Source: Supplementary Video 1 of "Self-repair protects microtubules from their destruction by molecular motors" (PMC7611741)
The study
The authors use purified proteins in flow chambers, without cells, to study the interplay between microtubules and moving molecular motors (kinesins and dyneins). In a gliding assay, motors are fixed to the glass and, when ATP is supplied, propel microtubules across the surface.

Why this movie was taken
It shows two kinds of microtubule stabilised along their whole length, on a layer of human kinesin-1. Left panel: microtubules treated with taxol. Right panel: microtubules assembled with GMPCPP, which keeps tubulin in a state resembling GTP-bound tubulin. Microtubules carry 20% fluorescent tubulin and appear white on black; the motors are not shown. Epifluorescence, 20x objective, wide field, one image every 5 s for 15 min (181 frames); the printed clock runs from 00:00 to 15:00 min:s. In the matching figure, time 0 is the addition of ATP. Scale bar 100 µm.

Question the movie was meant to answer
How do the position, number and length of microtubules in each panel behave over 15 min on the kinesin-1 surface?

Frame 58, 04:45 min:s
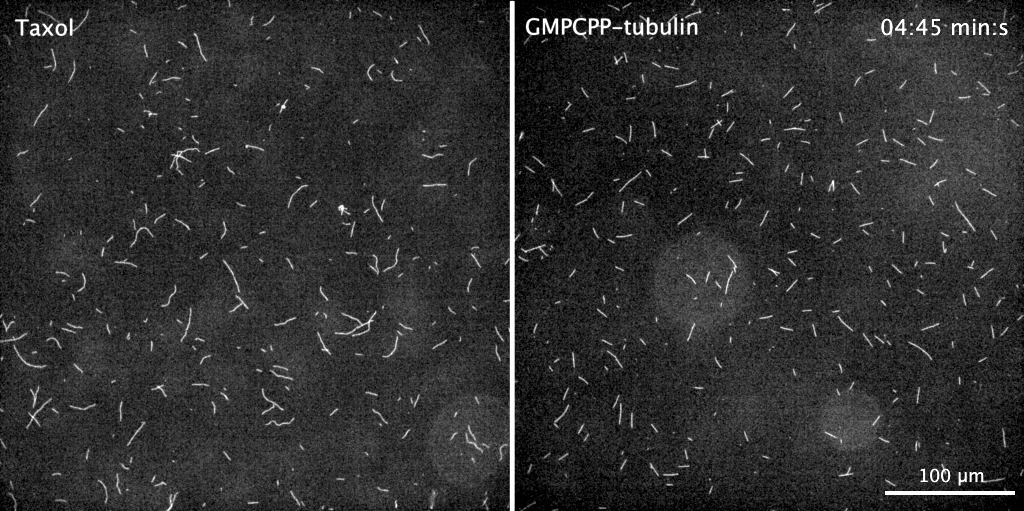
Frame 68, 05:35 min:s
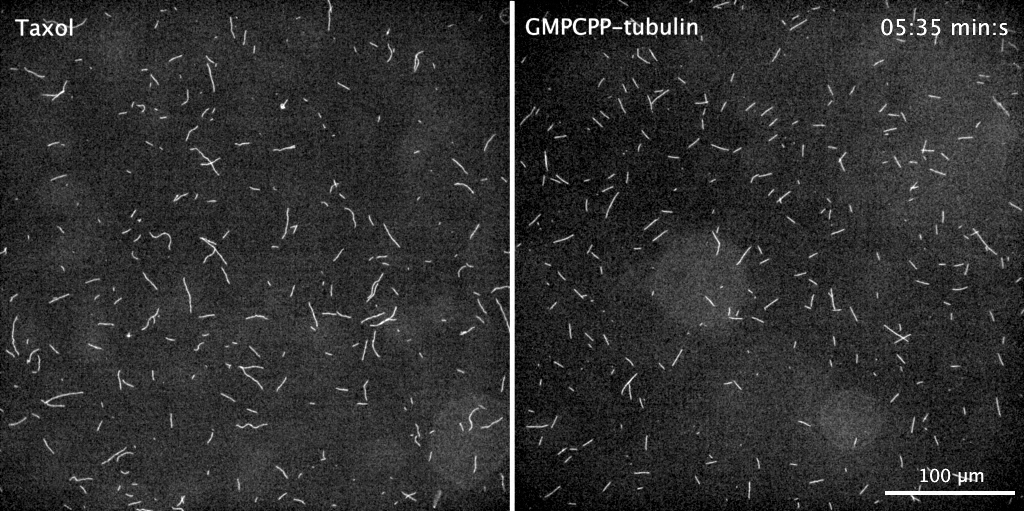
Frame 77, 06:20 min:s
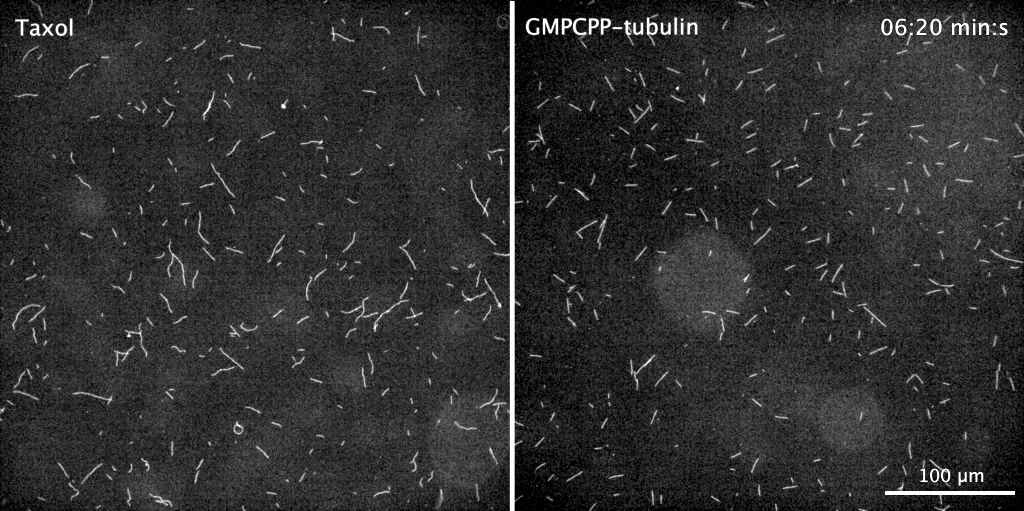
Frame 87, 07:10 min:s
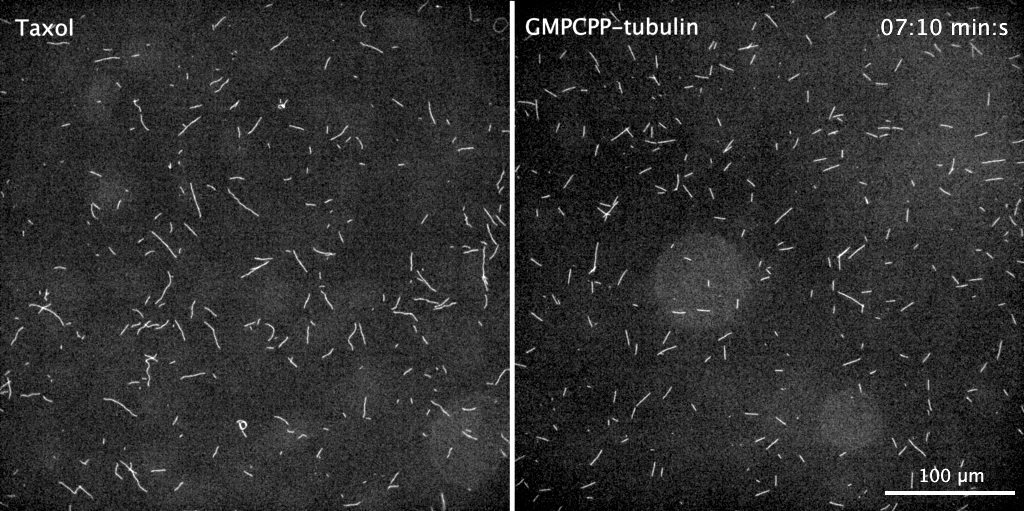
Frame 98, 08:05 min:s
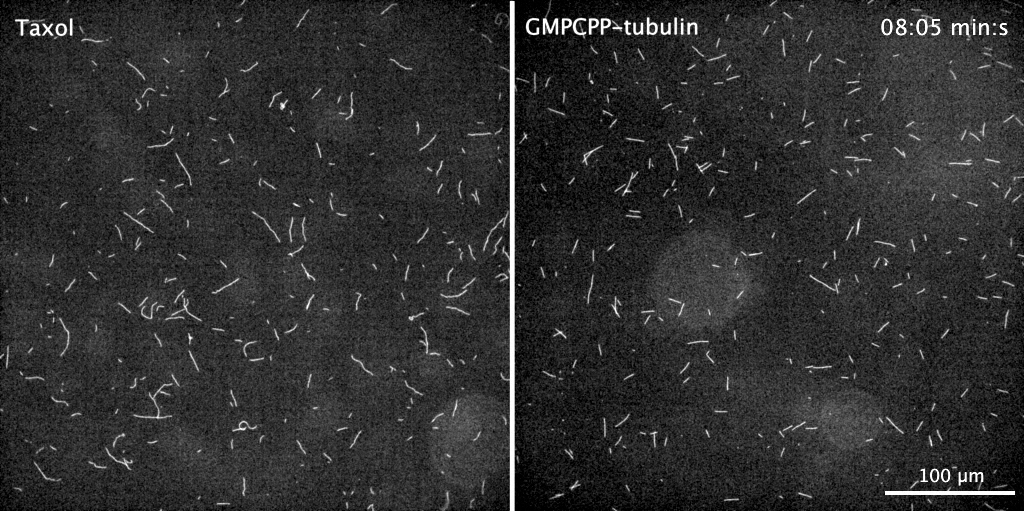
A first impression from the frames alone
A taxol microtubule held and coiled for nine minutes probably breaks inside its coil. Frames: the tip stops at 04:25 and the shaft bunches into a bright knot. With nothing seen approaching from 13:35, a straight segment of about 10-11 µm slides out and separates by 14:00, while a smaller knot stays at the same tip. Earlier measurements: segment plus remnant match the knot's fluorescence and the original length of about 21 µm. Established: taxol strengthens dimer contacts, and repeated bending can damage or soften lattices. Inference: whole-length stabilisation stops dimers being lost along a gliding path, but sustained sharp bending by motors may still sever the tube. The break came only after about nine minutes, while a hold of nearly four minutes ended with no visible damage, so damage may accumulate. The cut is hidden by overlap and this is one case.

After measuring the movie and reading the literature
Stuck, coiled taxol microtubule snaps after nine minutes
One drug-stabilised microtubule whose front end got stuck was wound into a tight coil by the motors for about nine minutes and then came apart in two, which is how such microtubules are already known to break.

What could not be tested comes first. The cut is hidden inside the knot, curvature there is below the pixel size, and only 1 of 3 long holds in the taxol panel ended in a break. Cause and any build-up of damage therefore remain untested here.

Microtubules glide when surface-bound kinesins push them forward. If the leading tip sticks, the motors behind keep pushing and the filament bends or coils. One taxol filament of about 22 µm can be followed from frame 22 into such a site. Its tip stops at about 04:25 and its shaft winds into a bright knot. At 13:40 a free end projects; by 14:00 a straight piece of about 9.5 µm has cleared the knot and glides away at about 0.5 µm/s. A smaller knot stays on the same tip. The cut came at or before about 13:40; 14:00 is only the separation.

The light accounts for one filament becoming two. The free filament carried about 7,500 units. With both pieces still touching and nothing clipped, the total is 7,517; once apart they carry about 2,880 and 3,550, or 86%. By calibration these are worth about 10 and 12 µm. A frame-by-frame census finds short pieces and one filament of about 8 px crossing the knot; that one leaves again, and nothing as long as the segment ever merges with it. This crossing ended about 75 s before the free end appeared, so a contribution cannot be ruled out. Nor can a weak joint in the original filament, or light damage.

The two other holds did not break. A second pinned filament left intact after about four minutes, and a ring coiled for about nine minutes shed no visible fragment. One break among three cannot separate weakening from chance. In Movie 2, one of two pinned filaments without taxol also failed, leaving short pieces.

The source paper plots total length (Figure 1C), which a clean break leaves unchanged, and describes buckling-associated breakage only for unstabilised filaments. Supplementary Figures 1 and 2 show no taxol breakage. The phenomenon is nevertheless known: a 2022 study recorded 116 breaks of taxol microtubules on kinesin-1, 111 after tip pinning, with rate rising exponentially with curvature and no early-late difference. Bending fatigue of taxol microtubules was measured in 2024.

Conclusion: a sound single observation of a documented failure. It is a reminder that a steady total-length plot does not show that individual filaments stay whole.

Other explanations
1. A second microtubule entered and left. For: several short pieces and one of about 8 px do cross. Against: the 8-px one leaves again at the same size, nothing of 12 px merges in frames 57-164, and the light falls by about half when the segment leaves. 0.04.
2. Two filaments joined end to end beforehand, parting at a weak joint. For: 20x cannot resolve a joint. Against: it bends as one smooth filament, frames 22-53, with no bright overlap. 0.1; not excluded.
3. Light damage as a main cause. For: the source paper and the 2022 study both name it, and Supplementary Figure 1C shows faster loss of fluorescently imaged GDP filaments. Against: the ring and second pin survived the same light. 0.12; no dark control exists.
4. The collision at frames 142-150 caused it. For: it is the largest contact, and the free end appears about 75 s after it clears. Against: the knot looks as before at frames 152-163. 0.05, though weakening cannot be excluded.
5. Display artefact. Unclipped frames conserve light and motion is continuous. Below 0.02.

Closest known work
Nearest: PMC9719553 (Tsitkov et al. 2022; opened). Same: taxol microtubules on surface kinesin-1, leading tip pinned, strong bending, break; 111 of 116 breaks followed pinning, and the rate rises exponentially with curvature. It uses a memoryless model and finds no difference between early and late observations. Differs: many events, finer pixels, 2 s interval. Left as new here: only a single long-held, tightly knotted example, which is not a new kind of event.
PMC11530518 (2024; opened): repeated bending fatigue of taxol microtubules measured on a stretched sheet, without ATP or pinning.
PMC13159159 (2026; opened): anchored, kinesin-buckled capped-GDP microtubules break at high curvature; it notes that breakage is slower in taxol studies.
PMC5175155 (abstract only): mentions fracture and wear; reports lengthwise splitting.
PMC12056559 (abstract only): simulations of pinned filaments rotating or beating.

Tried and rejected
Second filament entering: census of every frame 57-171 finds only short pieces and one of about 8 px that leaves again. Fixed-circle intensity was too noisy because neighbours enter it; replaced by component intensity with a free-filament calibration. Bleaching or gain drift: none. Stationary-object search of Movies 1, 2 and 8; most hits are passing traffic. Not done: tracking every filament for other breaks, so breaks elsewhere are not excluded and 1 of 3 is not a field-wide rate. Not possible: curvature in the closed knot, two-colour or dark controls.
Against my reading: separated pieces sum to 86%; opened coil reads 83-87%; a collision came about 75 s before the free end appeared; segment speed (0.5 µm/s) is below Supplementary Figure 1B (0.8).

